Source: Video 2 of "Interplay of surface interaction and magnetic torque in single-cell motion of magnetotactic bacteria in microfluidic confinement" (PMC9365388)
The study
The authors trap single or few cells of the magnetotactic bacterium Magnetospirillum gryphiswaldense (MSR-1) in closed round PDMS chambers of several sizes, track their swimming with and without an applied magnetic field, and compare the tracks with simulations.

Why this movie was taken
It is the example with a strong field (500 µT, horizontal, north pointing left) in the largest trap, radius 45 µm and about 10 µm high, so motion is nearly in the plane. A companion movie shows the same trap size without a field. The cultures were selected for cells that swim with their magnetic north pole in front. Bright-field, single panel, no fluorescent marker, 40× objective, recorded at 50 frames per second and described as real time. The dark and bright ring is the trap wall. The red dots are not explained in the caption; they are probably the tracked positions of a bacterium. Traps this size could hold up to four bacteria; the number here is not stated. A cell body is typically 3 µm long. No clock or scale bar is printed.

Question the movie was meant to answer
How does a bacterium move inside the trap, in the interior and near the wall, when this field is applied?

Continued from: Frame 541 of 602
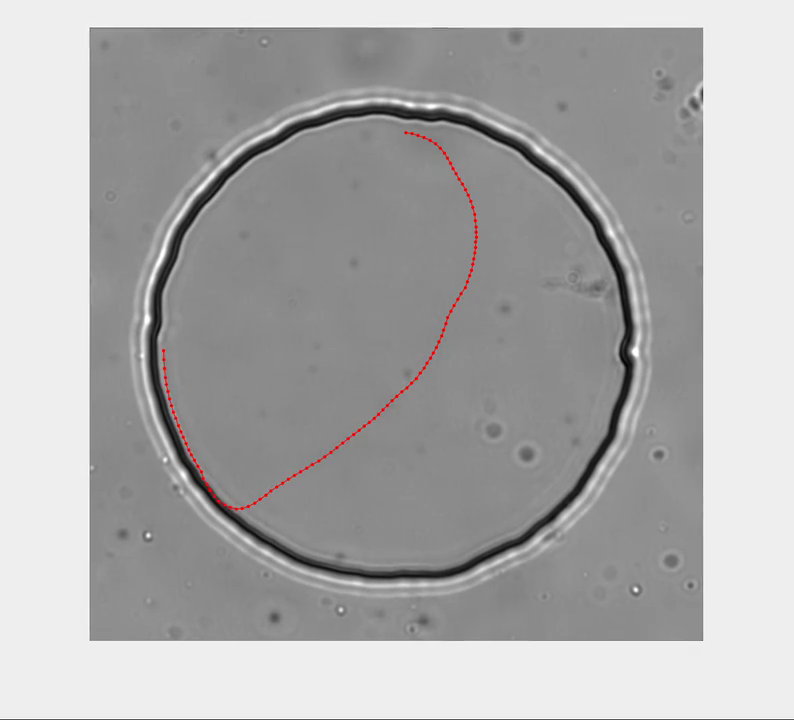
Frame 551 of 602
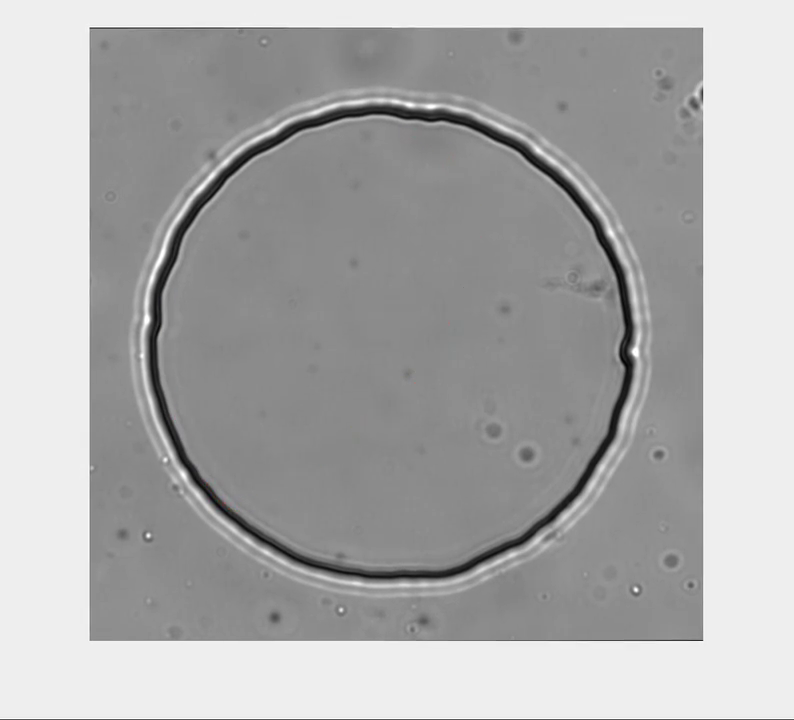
The cell slides past the trap's most north-facing point and keeps climbing, so the field does not pin it there. Its path starts to bend back with the upper wall, carrying it against its preferred heading. This is its second upward passage, and it repeats the first without the pause.

At that point the wall lies perpendicular to the field, so magnetic torque on a cell held along the wall should be near its maximum, pressing a north-leading nose outward. The earlier pause came when the cell arrived nearly square to the wall; this time it comes already sliding, and only slows to roughly half speed for a few frames near the small wall kink. Contact and near-wall hydrodynamics therefore probably keep the body close to tangential while flagellar thrust carries it through. Wall and field together can delay the cell but do not hold it.

The track then vanishes, but a faint moving signal still fits the same upward slide, so this is a tracking lapse and not a detachment. The leading pole stays unresolved.

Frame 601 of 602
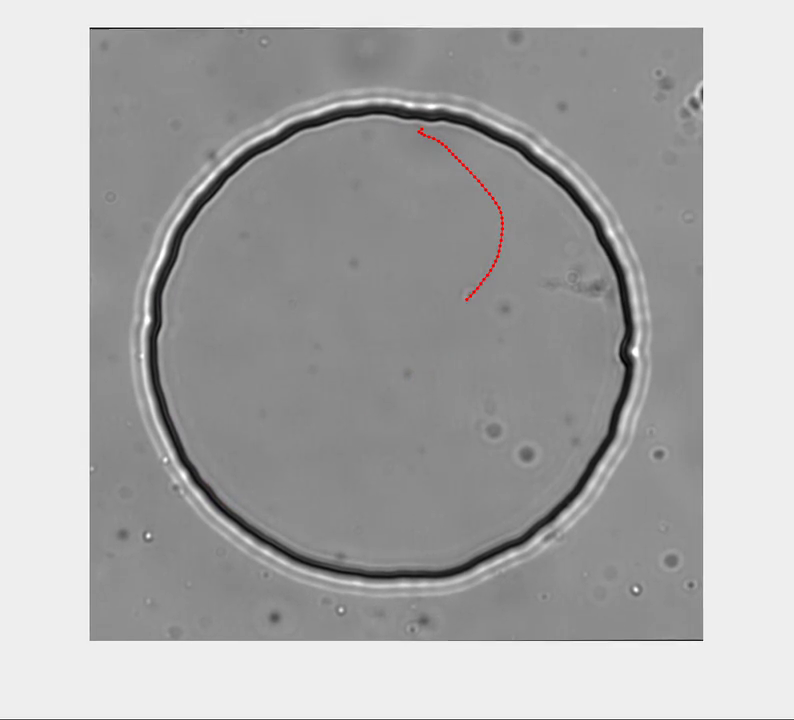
The cell completes its second upper-wall passage and starts another mirror-image loop: its faint body can be followed up the wall and over the top at an unbroken pace, after which the tracked cell moves away against its preferred heading and turns through the interior until it tilts toward field north. It is the same cell throughout.

It leaves close to the inward bulge, as in the first mirror loop, so wall shape may help release it here even though it was not needed below. The first track points form a tiny hook, but the earliest of them appears while the body has yet to reach that spot. The hook is therefore most likely a tracking error and not a brief reversal.

The cell then holds an oblique, nearly straight course despite substantial expected torque, before bending fairly sharply across the field, where torque peaks. Even spacing and no cusp there indicate steady thrust through the U-turn. It is still oblique as the movie nears its end.

Overall, the field sets the return direction without pinning the cell, and wall sliding carries it around either side; its leading pole was never resolved.

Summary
The system is one swimming *M. gryphiswaldense* cell. Its flagella supply thrust, and its magnetosome chain, known from other work, lets the field turn but not pull it. There are about 1.65 track points per movie frame; if points are taken at 50 per second, the file plays near 30 frames per second and lasts about 20 s. Times below use that scale, which gives a swimming speed of about 60 µm/s, near the 50 µm/s used in a model of this species (PMC12045620).

From the open interior (0 s), the cell crossed toward field north, met the wall, turned along it after a brief slowing and followed the curve back against its preferred direction (by 1.5–2.3 s). It then left the wall and made a U-turn back toward field north (2.8–3.8 s). Further lower-side U-turns were seen at about 6.5, 9.2 and 13 s. At about 14.2 s it paused for 0.2–0.3 s at the north-facing wall, then slid up instead of down and made a U-turn from the top (about 16 s). It then met the lower-left wall and slid up past the most north-facing point (17.5–18.3 s), and a second upper U-turn was under way at 20 s.

Tracking gaps hide parts of the wall passages, but a faint moving signal along the wall joins the tracked segments, at 54–64 µm/s, so a single identity is well supported. The leading pole was never resolved.

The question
The movie largely answers it. In the interior, the cell repeatedly curves until it swims toward field north, sometimes closely aligned (frames 133, 467), sometimes still oblique (503, 541). At the wall it slides almost as fast as it swims, even against its preferred heading, over roughly a quarter to half of the circumference. It then detaches and makes a U-turn (115, 209, 283, 391, 503, 601). It passes the north-facing point again and again, held there only for one short pause (interval before 467). So this field biases direction without confining the cell to one side.

In the no-field companion, two cells also follow the wall over long arcs, so wall sliding does not need the field. Their interior paths wander: about 17% of interior steps lie within 45° of the leftward axis, against 50% here. With one movie of each, this supports a magnetic effect on interior heading but does not measure its size. The wall mechanism and leading pole stay open.

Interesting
First, the loop changes handedness, from lower-wall to upper-wall circulation. All four arrivals at or above the most north-facing point turned down and both below it turned up, so wall slope at contact probably chooses the side, with no fixed chirality. I am confident of the switch and moderately so of its cause. Many tracked arrivals, with the field also reversed, would test it.

Second, U-turns span much of the trap, with oblique, nearly straight legs (frames 315, 541, 601). Rotation usually peaks near 3 rad/s, close to what I estimate from the species' mean moment and body drag (PMC5472611), so slow magnetic rotation can explain the width; wobble or drag near the floor or ceiling could explain the legs. Varying field strength and chamber height, with magnetic moment measured per cell, would separate them.

Third, no clear motor reversal appears, in the U-turns or the wall slides; the tiny hook near the top wall (601) is probably a tracking error. That fits other work describing reversals as rare in confined MSR-1 (PMC12045620). In simulations of the same species, 500 µT traps cells in obstacle corners (PMC12045620); the smooth round wall here may let it slide free, though that comparison is my guess. Fluorescent flagella, or a polar marker with higher magnification, would show motor direction and leading pole.

